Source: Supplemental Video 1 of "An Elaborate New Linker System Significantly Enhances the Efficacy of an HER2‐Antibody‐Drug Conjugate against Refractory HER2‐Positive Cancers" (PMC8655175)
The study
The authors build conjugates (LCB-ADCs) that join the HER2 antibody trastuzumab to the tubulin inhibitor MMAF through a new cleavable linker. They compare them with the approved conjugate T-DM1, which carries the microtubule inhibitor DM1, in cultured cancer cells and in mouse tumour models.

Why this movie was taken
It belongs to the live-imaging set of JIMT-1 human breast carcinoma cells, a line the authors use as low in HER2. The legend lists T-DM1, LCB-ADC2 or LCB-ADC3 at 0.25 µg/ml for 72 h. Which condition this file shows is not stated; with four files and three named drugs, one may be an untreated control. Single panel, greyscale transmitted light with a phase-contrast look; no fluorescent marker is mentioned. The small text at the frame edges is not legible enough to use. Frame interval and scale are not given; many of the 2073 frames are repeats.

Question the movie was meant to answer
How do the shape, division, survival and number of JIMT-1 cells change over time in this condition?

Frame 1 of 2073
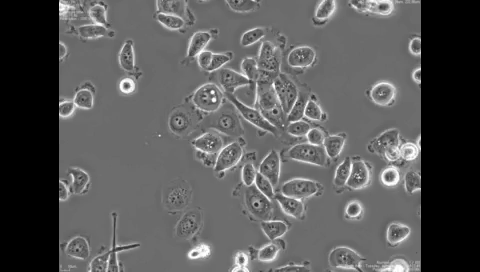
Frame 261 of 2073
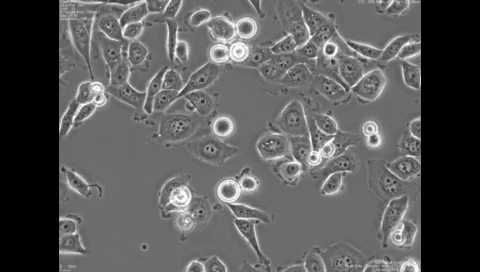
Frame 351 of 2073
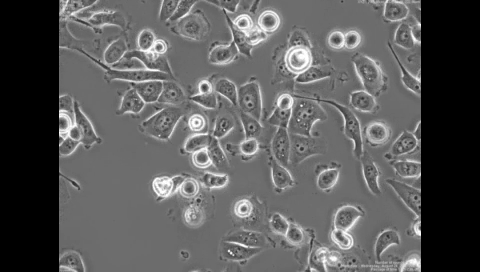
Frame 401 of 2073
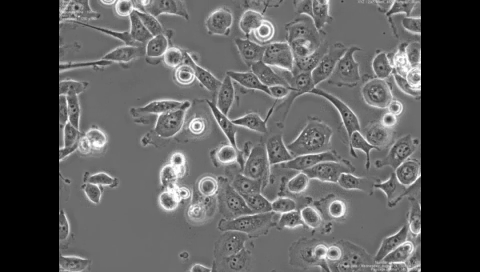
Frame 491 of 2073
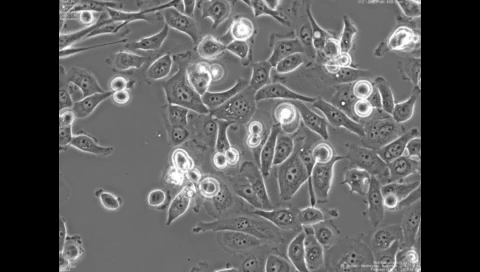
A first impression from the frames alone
A cell carrying an internal round body completes mitosis, and one daughter inherits the body. Seen: a round body stays inside the outline of a flat cell and moves with it. The host rounds up around it, so it shows as a bright core at about frames 293-351. The host then cleaves, and one daughter keeps a smaller bright remnant. Established: engulfment and entosis occur in breast carcinoma cells, and a large inner body can impair host cytokinesis. Inference: this host delayed division by only a few hours and passed the body to one daughter, making the daughters unequal in cargo and possibly in nutrient supply. The background does not mention cell-in-cell events. Phase contrast cannot exclude a body pressed on top of the host.

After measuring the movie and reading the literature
Cell with an apparent swallowed cell still divides
One breast cancer cell that appears to hold another cell rounds up, splits in two after about two and a half hours, and passes the body to only one daughter, although whether the body is truly inside was not tested.

What could not be tested comes first: phase contrast without z-sections or a membrane label cannot show that the body is inside the cell, and only one host was found. One look-alike counts against the easy reading. In Video 2 a rounded cell overlapping a neighbour makes the same bright core in a ring, then shifts to its edge.

The sequence itself is real. In this film of JIMT-1 breast cancer cells, a textured sphere, similar to a small rounded cell, lies against a host nucleus with one large nucleolus at frames 5-41. It gains a full halo and keeps that place until frame 285 while the island moves. At 10 minutes per image this is about 10 hours. At frame 293 the host has rounded. In 15 of 15 images to frame 361 the bright area lies within one outer ring of steady size, moving from the edge towards the centre. The cell is furrowed at 365 and two cells are present by 373. The upper one keeps the body; the lower is clear and respreads. In the upper daughter the body becomes a bright vacuole beside a grainy sphere for about 4.6 hours, until the cell is lost in a cluster.

A cell-in-cell structure remains the best reading, at about 65%. The strongest support is not the ring but the long fixed position before mitosis and the vacuole within the flat daughter afterwards. A cell riding on top is the main rival, at about 28%.

The reader's claim of division delayed by hours is not shown. Mitosis took about 150 minutes, against 40-80 (median about 50) in eleven hand-read neighbours, but two cells without a visible body took about 110 and 140 minutes and others stayed round for hours. One host cannot assign a cause. The movie grows to confluence, and Figure 3b shows T-DM1 close to control in these cells, so either condition fits.

No clear repeat was found in the tracks screened from the other three movies. The source paper's text, supplement and Figures 3 and 4 returned no mention of such events. The biology is known: inner cells persist through a lengthened mitosis in mouse progenitors, and entosis occurs in adherent breast cancer cells and disturbs host division. What is left is one example in JIMT-1, with the cargo seen to pass to one daughter.

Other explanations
1. A loose or dying cell stuck on top of the host or in a dent, about 28%. For: the Video 2 look-alike and many stacked round cells. Against: about 10 h beside one nucleolus, and the later vacuole within the flat daughter; the Video 2 pair shifts about and parts within hours.
2. A large vacuole or swallowed debris rather than a whole cell, about 5%. Against: early cell-like texture and size.
3. Exchange for another body during rounding, about 2%. No second body is seen arriving, but one 10-min gap remains.
Separate question, the slow mitosis: cargo, drug or ordinary variation cannot be told apart with one host. The movie is one of two that grow to confluence. Figure 3b shows T-DM1 close to control in JIMT-1 (G2/M 22.1-22.3% against 16.8-24.9%), so control and T-DM1 both fit.

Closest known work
Nearest: PMC9816111 (Pals1, opened). Same: live imaging of dividing cells holding inner cells; persistence through mitosis in 57% of structures; longer mitosis with an inner cell; cytokinesis defects. Differs: mouse cortical progenitors; cells could not be traced through the full cycle, and outer-cell fate was left open.

PMC5505699 (Durgan 2017, opened). Same: adherent breast cancer cells (MCF7) form cell-in-cell structures, mostly with inner-cell death; taxol raises the number in MCF7, nocodazole and STLC in 16HBE. Differs: in the passages read, host outcome is scored as multinucleation, not as a host followed through a completed division.

PMC10907354 (review, opened): inner cells may live, escape, divide or die, and can disturb host division.

Krajcovic 2011 is known here only as cited in PMC5505699; not opened. PMC3219209 (T-DM1 in JIMT-1) seen as title and abstract only.

Left as new: one adherent JIMT-1 example, with the cargo followed for about 4.6 h in one daughter.

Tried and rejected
Bright core in a ring as proof of being inside: rejected, because a stacked pair in Video 2 gives the same look. Slow mitosis caused by the body: not accepted, one host, and body-free cells at about 110 and 140 min. Repeat search in all four movies: only the known host was accepted; the Video 2 candidate failed on enlargement. Naming the drug: not readable from the file. Fate of the cargo daughter after about frame 497: lost in a cluster.

